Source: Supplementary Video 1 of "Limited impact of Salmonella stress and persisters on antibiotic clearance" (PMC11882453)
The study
The authors measure how antibiotics act on Salmonella enterica serovar Typhimurium in infected mice, tissue-mimicking chemostats and microfluidic devices, including live imaging of DNA damage in single cells.

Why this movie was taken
It is the control without antibiotic. Bacteria grow in a microfluidic device in nutrient-poor medium and are then switched to rich lysogeny broth (LB; the yellow label marks this medium). They carry RecA(R29A)-mCherry on a plasmid under the recA promoter. RecA gathers into foci at DNA double-strand breaks; the authors separate foci lasting under and over 5 min. Overall signal can also rise when the SOS response induces the promoter. Single panel: red fluorescence, apparently Laplacian-of-Gaussian filtered as in the paper's related images, in false colour (blue/purple weaker, red stronger); dark rims around cells are probably from filtering. Frames 1 min apart, 37 °C; printed clock, read as h:min, runs from -01:00 to 06:30. Scale bar length not stated for the movie.

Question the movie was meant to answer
How do RecA-mCherry signal, cell shape and division behave before and after the change of medium, without antibiotic?

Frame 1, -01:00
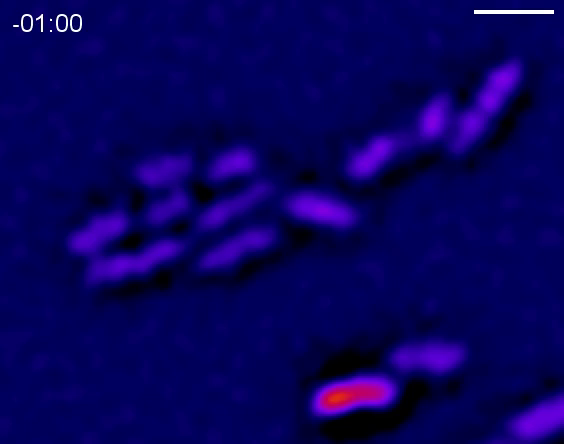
These Salmonella are growing slowly in poor medium, and most show little sign of DNA damage. Each rod copies its chromosome, segregates it and divides at mid-cell. When a replication fork breaks, RecBCD processes the broken end and loads RecA onto the exposed single strand; the filament finds an intact sister copy for repair and also triggers LexA self-cleavage, which switches on SOS genes, including recA itself. RecA-mCherry can therefore report damage in two ways, by gathering into a focus and by becoming more abundant. The R29A change probably limits RecA clusters that form away from DNA, as the equivalent mutation does in E. coli.

Most of the dozen or so cells carry weak, fairly even RecA, consistent with basal promoter activity and no obvious break under repair. They are short, as expected when nutrients are scarce, and a few show a mid-length dip that could be a septum or two cells end to end. One cell holds far more RecA, concentrated toward one half: perhaps spontaneous damage with SOS induction, or simply more plasmid copies. A single frame cannot tell these apart, nor show how long a focus lasts. The switch to LB will test whether faster growth and replication alone change RecA, without antibiotic.

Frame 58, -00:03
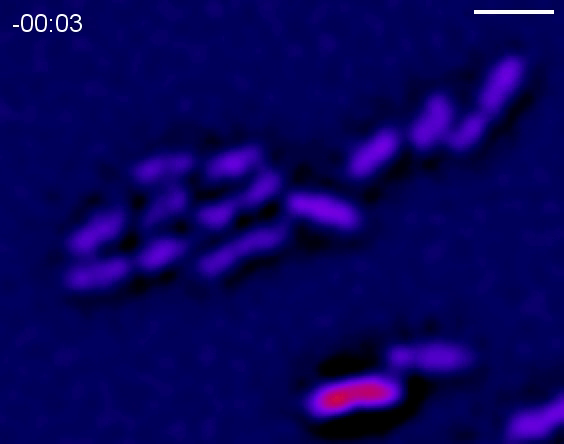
Still in poor medium, the Salmonella grow and divide slowly without any general rise in RecA. In nearly an hour only one division is convincing: the long rod at the colony's lower edge, which already had a mid-length dip, resolves into two daughters with a gap that first opens at about -00:22 and is clear now. That dip was therefore probably a septum. A neighbouring rod has just developed a similar mid-cell gap, but a single frame cannot confirm its division. Most others lengthen only slightly, as expected when nutrients limit biosynthesis.

The RecA-rich cell stays far above its siblings and elongates slightly without visibly dividing. Its brighter half evens out, returns and fades again, so a lasting focus looks less likely, though this may partly be noise. Its high total could reflect ongoing SOS, earlier induction or more plasmid copies: mCherry is stable, and slow growth barely dilutes it.

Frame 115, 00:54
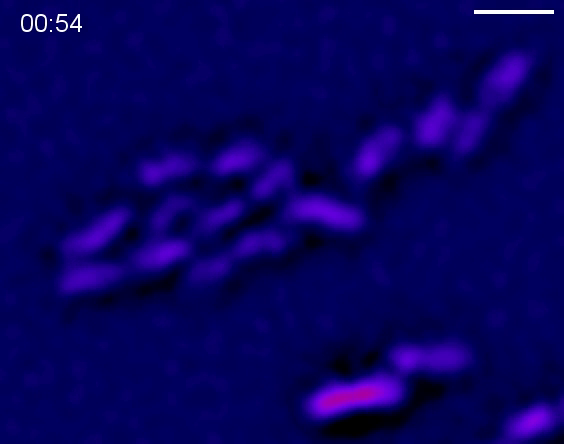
The Salmonella are still growing slowly in poor medium, and RecA condenses only briefly, in single cells. A short rod inside the colony gathers its RecA into one compact focus near its end at 00:20–00:22 and has spread it again by 00:24; the RecA-rich cell shows a strong patch only at 00:22–00:23. Such a brief focus fits RecA loading at a broken fork: in *E. coli*, it stays visible at a replication-dependent break for a median of 1.5 min [PMC6028544]. Off-DNA clustering remains possible. By the end the short rod holds slightly more RecA than before.

No LB label has appeared. In the enrofloxacin companion movie the drug goes on at clock zero; here none is given, so no change is expected there. Most rods indeed lengthen little.

The neighbouring rod whose mid-cell gap was uncertain has now probably divided, since its halves stay separate and shift apart. The long rod beside it narrows at mid-length into two distinct halves, so septation is probably finishing there too.

The RecA-rich cell slowly loses signal while lengthening by about an eighth, so dilution may explain much of the fall. The extra dimness of all cells at 00:54 is a momentary loss of focus.

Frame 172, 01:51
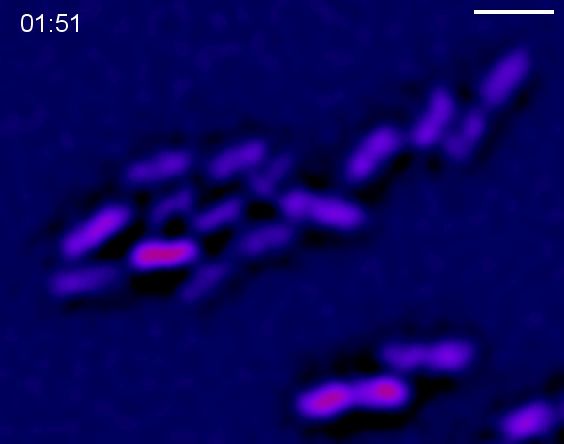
One Salmonella inside the colony is switching on RecA strongly, while the population keeps growing slowly and still no LB label has appeared. It is the short rod that held a brief focus at 00:20–00:22. Its RecA-mCherry climbs steadily over the hour from near its siblings' level to one of the highest in the field. A leading-edge neighbour also rises, but more modestly, while several other touching cells stay dim or fade, so focus drift or a shared medium change is unlikely. The signal fills most of the rod without a lasting focus, which fits new synthesis from the recA promoter, probably spontaneous SOS induction after damage, although a rise in plasmid copies could look similar and one earlier focus cannot prove the link. The cell lengthens only slightly and does not visibly divide.

The original RecA-rich cell now narrows at mid-length, with strong RecA in both halves, so it is probably septating. In *E. coli*, strong SOS blocks FtsZ through SulA, so constriction argues that any SOS here is weak or past. Its RecA keeps falling slowly as it lengthens, which fits stopped induction and dilution.

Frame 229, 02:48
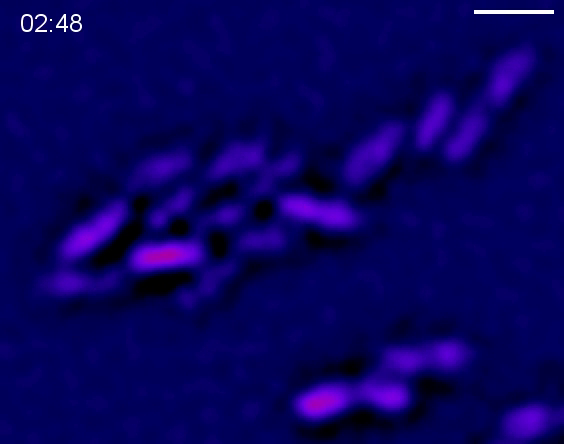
The original RecA-rich Salmonella has probably finished dividing in poor medium, strengthening the view that any SOS response there no longer blocks septation. Its mid-cell constriction becomes a dim gap from about 02:20. The halves, similarly rich in RecA at first, then stay unequal: one keeps a strong core, while the other fades within about 20 minutes. That is too fast for dilution in such a slowly growing cell, and mCherry is usually stable, so a tilt or shift out of focus is the likelier cause, although continued synthesis in the brighter daughter could add to the difference.

The sibling inside the colony that switched on RecA has stopped climbing. Its level holds or eases slightly while it lengthens a little without constricting, suggesting that synthesis now roughly balances dilution and bleaching, with division perhaps delayed. No compact focus persists.

Most other cells barely grow and many look fainter, so neither faster growth nor general SOS induction is apparent. The LB label is still absent, consistent with the switch not having happened yet.

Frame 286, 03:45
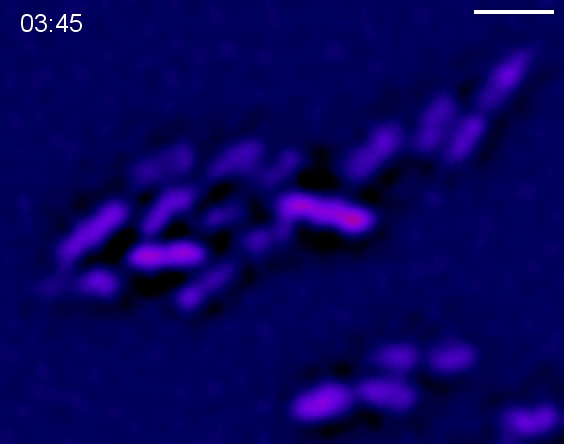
Another Salmonella, at the colony's outer flank, is now accumulating RecA while the first inducer eases off, so RecA rises and falls cell by cell without antibiotic. The flank rod brightens mainly after about 03:15 and lengthens by roughly a fifth without clearly dividing. Synthesis must therefore be outpacing dilution, probably through spontaneous SOS induction, although plasmid copies or focus could contribute. A stronger patch near one pole appears only at the end, too briefly to tell a repair focus from uneven RecA. A dim rod inside the colony also brightens modestly.

The earlier inducer loses its strong core and ends with a slight mid-length dip. That may be early septation, but a similar dip came and went before. The brighter daughter of the original RecA-rich cell fades toward its sister's level, which weakens my suggestion of continued synthesis there. The neighbouring pair is now clearly separated, consistent with completed division. Growth remains slow elsewhere, and no LB label has appeared.

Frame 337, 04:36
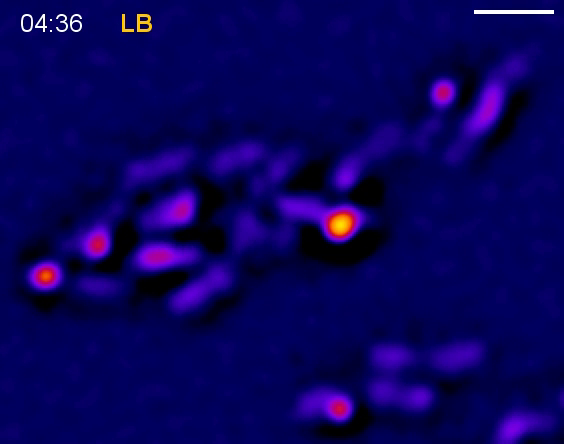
LB has now reached the Salmonella, and within about 4 minutes RecA gathers into compact foci in several cells, without antibiotic. The LB label comes on at 04:30. RecA stays spread along the rods until 04:33, apart from faint, brief patches in one leading rod near 03:52 and 03:55; tight spots then appear in three cells at 04:34 and at least five by 04:36, mostly near cell ends. The flank rod, which had gone on accumulating RecA through the rest of the poor-medium phase, holds the strongest. Its other half dims, so existing RecA is largely relocating; recA induction would be slower and fill the cell. Cells rich and poor in RecA both respond, though many show no focus.

Near-simultaneous onset implicates the medium change. Sudden nutrients may accelerate replication before repair and precursor supply keep up, so forks break and RecA loads onto resected ends. Protein clustering, or salt and osmotic stress compacting the cytoplasm, remain possible, since R29A may not abolish off-DNA assemblies. The foci are too new to show whether they last beyond 5 min, and rapid elongation has not begun.

The flank rod's 03:45 patch did not persist.

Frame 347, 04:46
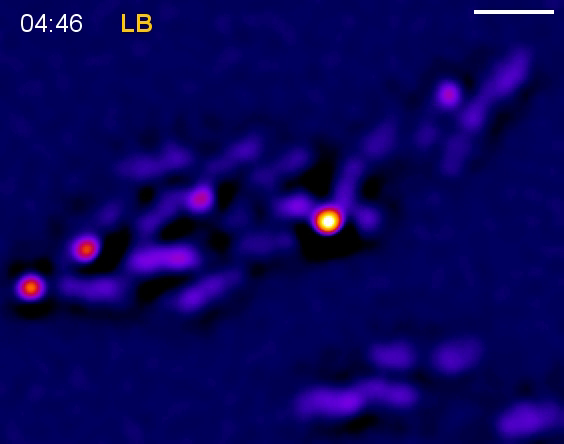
After the shift to LB, the RecA foci separate into short-lived and persistent ones, showing that these assemblies are reversible. A rod inside the colony compacts RecA at one end until about 04:42, then spreads it along its length again. A cell in the lower group holds its focus from 04:36 to 04:41, and its neighbour at the field's edge has one only briefly, around 04:38. These cells release RecA rather than losing it, consistent with rapid repair or with a brief clustering response to the new medium.

The flank rod instead strengthens its focus from 04:40. Two cells at the colony's leading end, one deeper inside and one in the outer group still hold theirs at 04:46, some weakening around 04:42–04:44, so several foci last 10 min or more without antibiotic. In *E. coli*, repair between already separated sister loci takes about 15 min, with RecA structures lasting about 9 min [PMC8443446], whereas foci at replication-dependent breaks last a median of 1.5 min [PMC6028544]. The long ones may therefore be slower repairs, but their frequent position near cell ends keeps off-DNA clusters possible.

Most cells show no general RecA rise, so broad SOS induction is not evident. The outermost cell moves outward and a neighbour lengthens slightly, perhaps early acceleration of growth.

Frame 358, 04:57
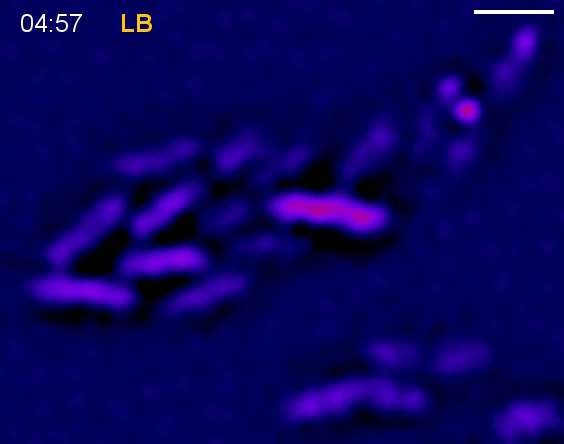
Nearly half an hour into LB, the Salmonella are releasing RecA from most foci, and growth is only beginning to quicken. The flank rod's focus spreads by 04:50, briefly re-forms at 04:53, then disperses into a rod still rich in RecA. The two leading rods refill evenly by 04:57, one after losing and regaining its focus, and the deeper rod loses and regains one near the same end until 04:55. In the outer group, one rod keeps its focus for about 14 min, to 04:48, then regains one from 04:52; its neighbour starts to flash a focus on and off at the facing end. RecA therefore moves between focus and cytoplasm within minutes rather than being destroyed.

The foci I called persistent are thus less stable than they seemed. Repeated filament assembly at one unresolved break could explain this, but so could reversible off-DNA clusters. The flank focus lay near mid-length, so not all are polar. One strong focus remains, in the outer group.

The flank rod is now about a tenth longer than just before LB, modest but faster than its earlier growth, so the foci have not stopped elongation. General SOS induction is still not evident.

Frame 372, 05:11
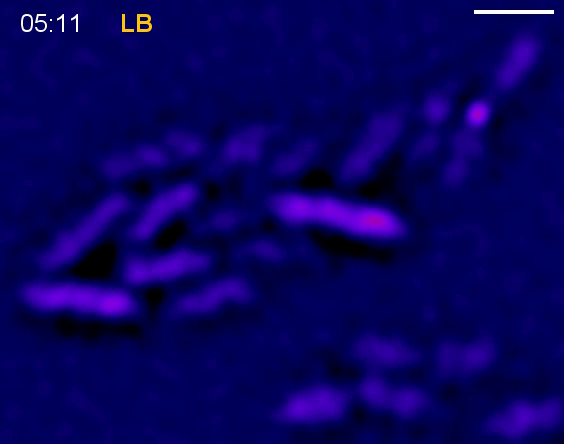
The Salmonella keep elongating in LB while individual cells briefly gather RecA and release it, now out of step with one another. In the outer group, one rod repeats this at the same end almost rhythmically: its focus at 04:57 is gone by 05:00, returns at 05:01, 05:04, 05:07–05:08 and 05:10–05:11, and each time lasts only a minute or two before RecA spreads again. Its neighbour holds one from 05:00 to 05:03. The focus at 05:11 is therefore not one lasting assembly. A rod beside the RecA-rich flank cell gathers RecA at its inner end on and off until about 05:04, then refills. In the lower group, foci at 04:58 and 05:06 are each gone within about a minute.

Such short cycles fit brief repair attempts at stressed forks, like the transient foci at replication-dependent breaks in *E. coli* [PMC6028544], or reversible off-DNA clustering.

The flank rod and several others lengthen by roughly 10–15%, still well below typical LB growth, so adaptation is probably incomplete. The flank rod dims as it grows, suggesting that dilution now outpaces RecA synthesis. In the lower group, the original RecA-rich cell's two daughters, which had looked joined end to end, are clearly separate again, and SOS remains limited.

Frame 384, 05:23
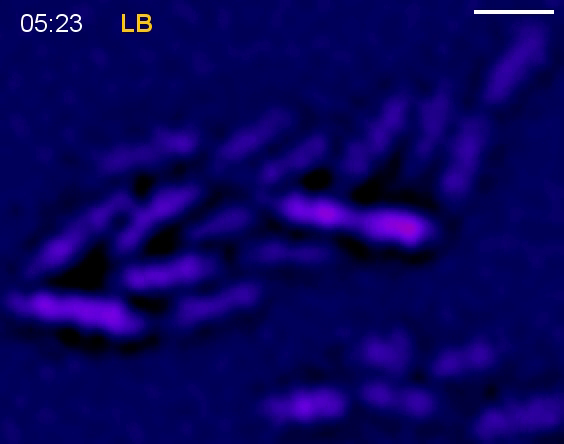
The Salmonella are accelerating in LB while their RecA foci die away, so the transient RecA response ends without stopping growth. In the outer group, one rod spreads its RecA by 05:13 as its neighbour shows a focus; the first then re-forms one near the same place at 05:15, and both carry RecA along their lengths from 05:17 with no clear focus afterward. Each visible assembly is brief, but the repeated site fits either one break that takes several attempts to repair or a recurrent off-DNA cluster.

The RecA-rich flank rod lengthens by nearly a fifth in 12 minutes, a doubling time of perhaps 50 minutes, and the long rod at the colony's lower edge by about an eighth, so adaptation to LB is advancing. The flank rod also develops a mid-length dip from about 05:15, clear by 05:21, with strong RecA in both halves. It is probably starting to septate, which argues against a strong SOS block on division. Its RecA keeps thinning roughly in step with its lengthening, which supports dilution of existing protein rather than new synthesis.

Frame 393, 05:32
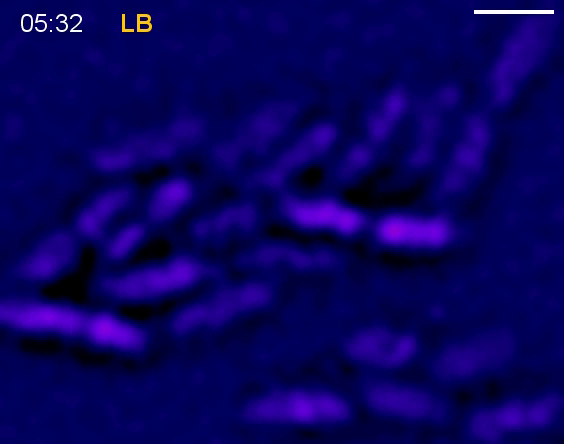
The Salmonella are now turning faster growth in LB into division, almost an hour after the shift. The RecA-rich flank rod's dip deepens into a clear gap by 05:29, which persists, so septation has probably finished. Both daughters inherit abundant RecA, and neither holds a lasting focus. In the inner part of the colony, a long rod also resolves into two halves between 05:26 and 05:30. Its neighbour shows a distinct gap at 05:32, and the lower-edge rod a sharper dip, but these latest changes need confirmation.

In *E. coli*, mass growth accelerates soon after a nutrient upshift, while division lags. Chromosome rounds begun earlier may have to finish first, or cells may favour making ribosomes over division proteins for a while, as a model of upshift data proposes [PMC10163005]. The cluster of divisions fits such a delay, whichever its cause. A lower-group rod lengthens by about a quarter in 9 minutes, approaching typical LB growth.

RecA does not rise generally, and many cells look slightly fainter, consistent with dilution or focus drift. The early foci therefore did not lead to a lasting, population-wide SOS block on division.

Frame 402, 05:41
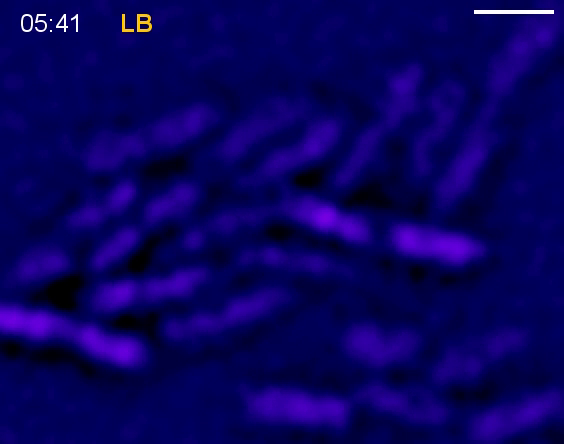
The Salmonella now grow steadily in LB, and RecA foci appear only singly and briefly. The outer daughter of the RecA-rich flank cell lengthens by between a tenth and a fifth in 9 minutes, a doubling time of roughly 40–50 minutes, so adaptation looks well advanced, though not every cell is at full LB speed. It gathers RecA near its new pole at 05:40 and spreads it again by 05:41. A rod on the colony's inner side of this pair does the same at 05:35–05:36, losing its focus by 05:37. Each assembly lasts under about 3 minutes, which fits a quickly resolved fork problem or reversible off-DNA clustering, and neither cell visibly stops growing.

The lower-edge rod shows a mid-length gap from 05:36 to 05:40, and its end half tilts away, so septation is probably nearly complete, although the gap looks shallower at 05:41. The inner neighbour's gap at 05:32 came and went before reappearing, so its division remains likely rather than certain. Another inner rod now dips at mid-length.

RecA stays level or falls slightly in most cells, consistent with dilution by growth, though focus may contribute.

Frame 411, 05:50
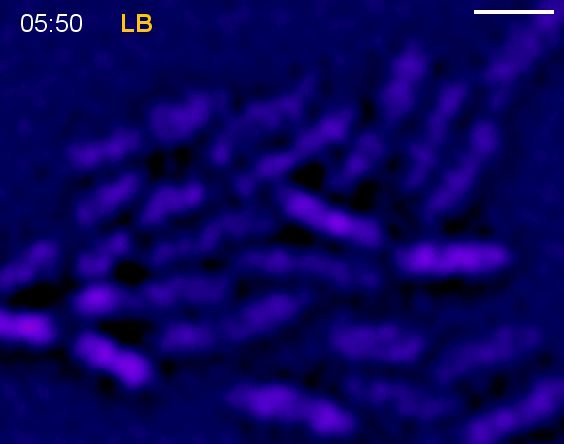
The Salmonella are dividing across the colony in LB, about 80 minutes after the shift, while RecA stays level overall. The lower-edge rod has completed its division: its gap reopens by 05:42, persists and widens as the daughters move apart, so the shallower gap at 05:41 was only momentary. Two rods on the colony's far side also resolve into separate halves. This wave fits chromosome rounds finishing and releasing septation after growth has already accelerated.

The inner neighbour's gap vanishes around 05:46, so the earlier gaps did not mark completed division. By 05:50 its halves look separate, with RecA compact in the outer one since 05:49, too recently to time. The lower-edge daughter concentrates RecA centrally at 05:46 and spreads it by 05:47, another brief assembly.

The outer flank daughter lengthens by nearly a fifth, and a lower-group rod by about a quarter, developing a mid-length dip. Growth and division therefore continue without sign of a general SOS block.

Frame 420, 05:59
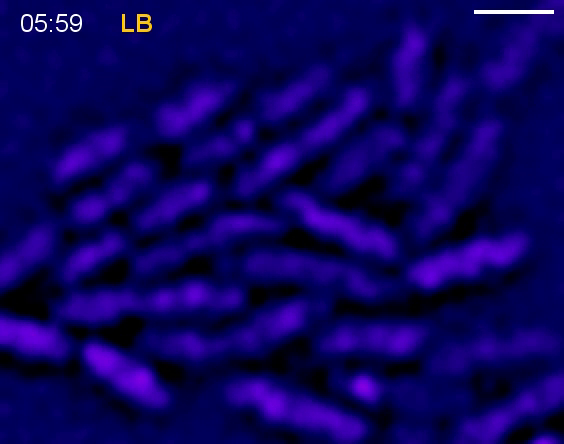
About 90 minutes into LB, the Salmonella show a new scatter of short RecA foci while they keep elongating. In the inner rod whose halves had just separated, the compact RecA at 05:50 was a real focus: it strengthens by 05:52, and from 05:54 RecA again spreads along the cell. A RecA-rich cell at the field's edge gathers its RecA by 05:51 and releases it by 05:56. The outer flank daughter shows a strong focus near its inner end at 05:55, weaker at 05:56 and gone by 05:57, and a dim rod beside it has one only at 05:54.

The foci last about 5 min or less and RecA refills the rods, so this is redistribution rather than synthesis. Faster replication in LB probably brings occasional fork breaks that are quickly repaired, although off-DNA clustering remains possible. A dim lower-group rod gains a spot at 05:59, too recent to time.

The lower-edge daughter lengthens by roughly a fifth. The lower-group rod's dip has not deepened, so its septation is unconfirmed. RecA shows no sustained general rise.

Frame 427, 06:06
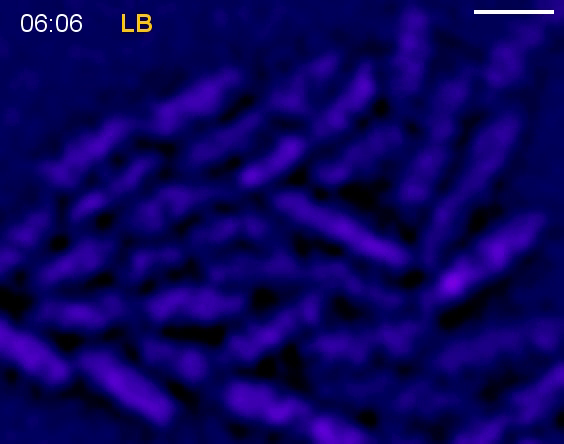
Two ordinary, RecA-poor Salmonella pull most of their visible RecA into single foci, among the most intense in LB so far, then release it within minutes. A short rod toward one side of the colony condenses its signal between 05:59 and 06:00, holds it at 06:01, shows only a weaker patch at 06:02 and is filled along its length by 06:04. A dim rod near the colony's centre forms a similar focus at 06:02, shrinks it by 06:04 and disperses it by 06:05. Each cell returns to about its former brightness, so existing RecA is moving and SOS induction is not needed. Rapid loading at a fork break, then quick repair, is plausible; so is off-DNA bundling. The dim lower-group rod's spot was gone by 06:00.

Division continues: a long inner rod resolves into two halves by 06:05, and two end-to-end pairs gain lasting gaps. Another rod lengthens by nearly a fifth in 7 minutes. The RecA-rich flank cell brightens near one end at 06:06, too recently to time.

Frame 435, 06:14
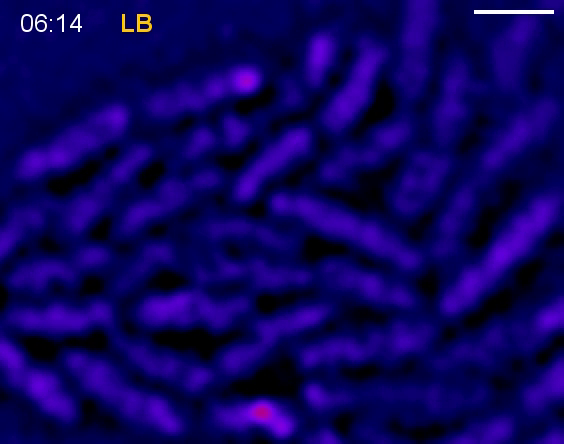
The Salmonella keep growing fast in LB while RecA foci become more intense in a few cells, some reversing within minutes. A rod at the colony's outer side is evenly filled at 06:12, shows almost all its visible RecA in one end focus at 06:13, and is refilled by 06:14. Synthesis cannot explain that cycle, so existing RecA is moving, although filtering may exaggerate how empty the rest of the rod looks. Such speed is compatible with repair at a broken fork, where RecA foci last a median of 1.5 min in *E. coli* [PMC6028544], and also with reversible off-DNA clustering; it is too quick for the roughly 15-minute repair between separated sisters [PMC8443446].

The RecA-rich flank cell's end focus strengthens at 06:07 and is gone by 06:09; a lower-group rod has one only around 06:09. Stronger foci in a lower RecA-rich rod, seen from 06:13, and in an outer rod at 06:14 cannot yet be timed.

The flank cell lengthens by about an eighth and the refilled outer rod by about a fifth in 8 minutes, and a long rod beside the flank cell resolves into two lasting halves. The foci have therefore not stopped growth.

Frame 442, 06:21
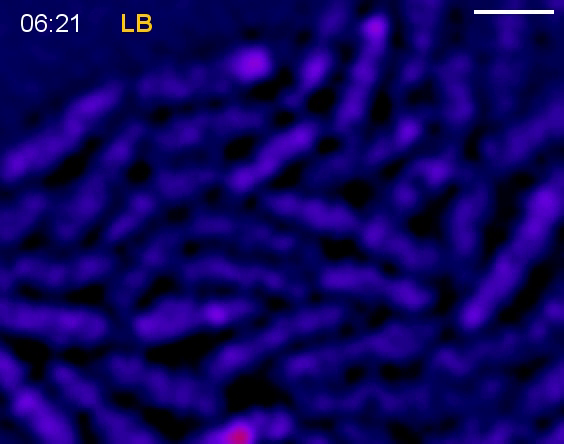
The Salmonella now show both kinds of RecA response at once in LB: quick gather-and-release, and an assembly lasting longer than 5 minutes. The lower RecA-rich rod's focus, present since 06:13, broadens around 06:15–06:16, becomes the most intense here by 06:19 and remains at 06:21. A break under slower repair could explain this, although the loosening could separate two assemblies, and its high RecA content may favour off-DNA clustering.

The outer rod's end focus at 06:14 disperses by 06:16 but re-forms near the same end by 06:19, as expected from repeated repair attempts or a recurrent polar cluster. Its neighbour condenses nearly all visible RecA at its inner end by 06:18–06:19, then refills by 06:20.

That neighbour lengthens by more than a tenth in 7 minutes despite its focus, and another outer rod by roughly a sixth. A central long rod shows a mid-length gap only at 06:21, so its division is unconfirmed. RecA still shows no general rise that would suggest widespread SOS.

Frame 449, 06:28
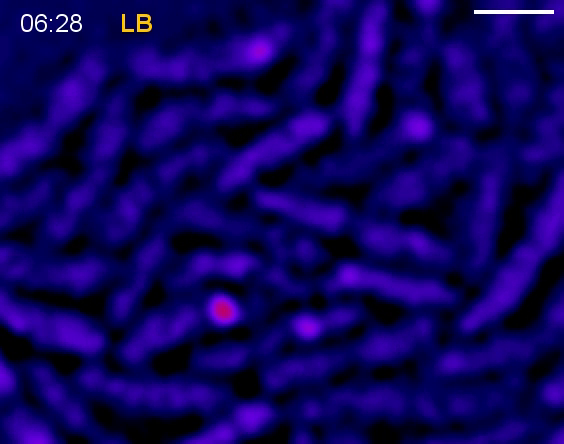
The Salmonella are now cycling RecA between cytoplasm and focus in several cells at once, and the lasting assembly has come apart. In the lower RecA-rich rod the focus remains until 06:23 and is gone by 06:24, after about 10 minutes. That fits a slower repair that ended, although the cell lies at the field's edge and could have tilted.

A central rod, showing only a small end spot at 06:21 and none at 06:22, packs RecA into a focus there at 06:23–06:24, about as intense as any in the past quarter of an hour but well below those seen just after the shift. It largely refills by 06:26 and condenses RecA again at the same end by 06:28. The outer rod gathers and releases RecA repeatedly near one end. Repeated loading at one troubled fork is possible, but this regularity also suits a recurring off-DNA cluster. A lower-group rod forms a curved, elongated assembly only at 06:24, perhaps a RecA bundle.

One inner rod lengthens by about a fifth in 7 minutes, and the long outer-flank rod gains a clear gap by 06:28, probably septation. Growth continues without a general RecA rise.

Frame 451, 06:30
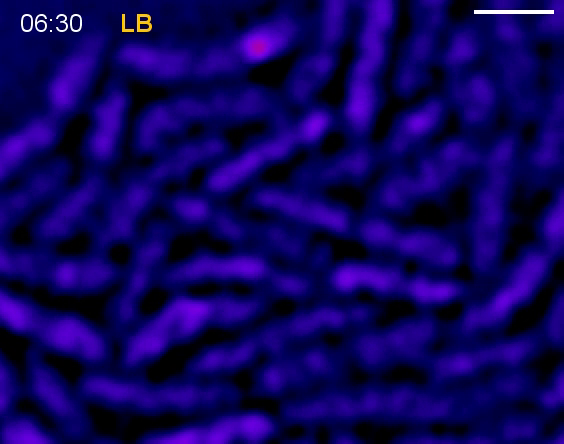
Two hours into LB, the Salmonella release RecA from three foci within two minutes while dividing, so these assemblies remain reversible to the end. The central rod loses its intense second focus: only a weaker patch remains at 06:29, and by 06:30 RecA is spread along the cell, though a touching neighbour blurs the boundary. A lower rod and a short inner rod tighten theirs at 06:29, then refill by 06:30. The outer rod instead strengthens its end focus and keeps it, another turn of its recurring cycle that the movie ends too soon to time.

The outer-flank rod's gap widens, supporting completed division. A long rod on the opposite flank and an inner rod also gain gaps, probably septa.

Without antibiotic, then, RecA foci, mostly brief but lasting 10 minutes or more in several cells just after the shift, coexist with growth and division, without broad SOS induction. Replication-linked breaks could explain them, but RecA alone cannot exclude off-DNA clustering.

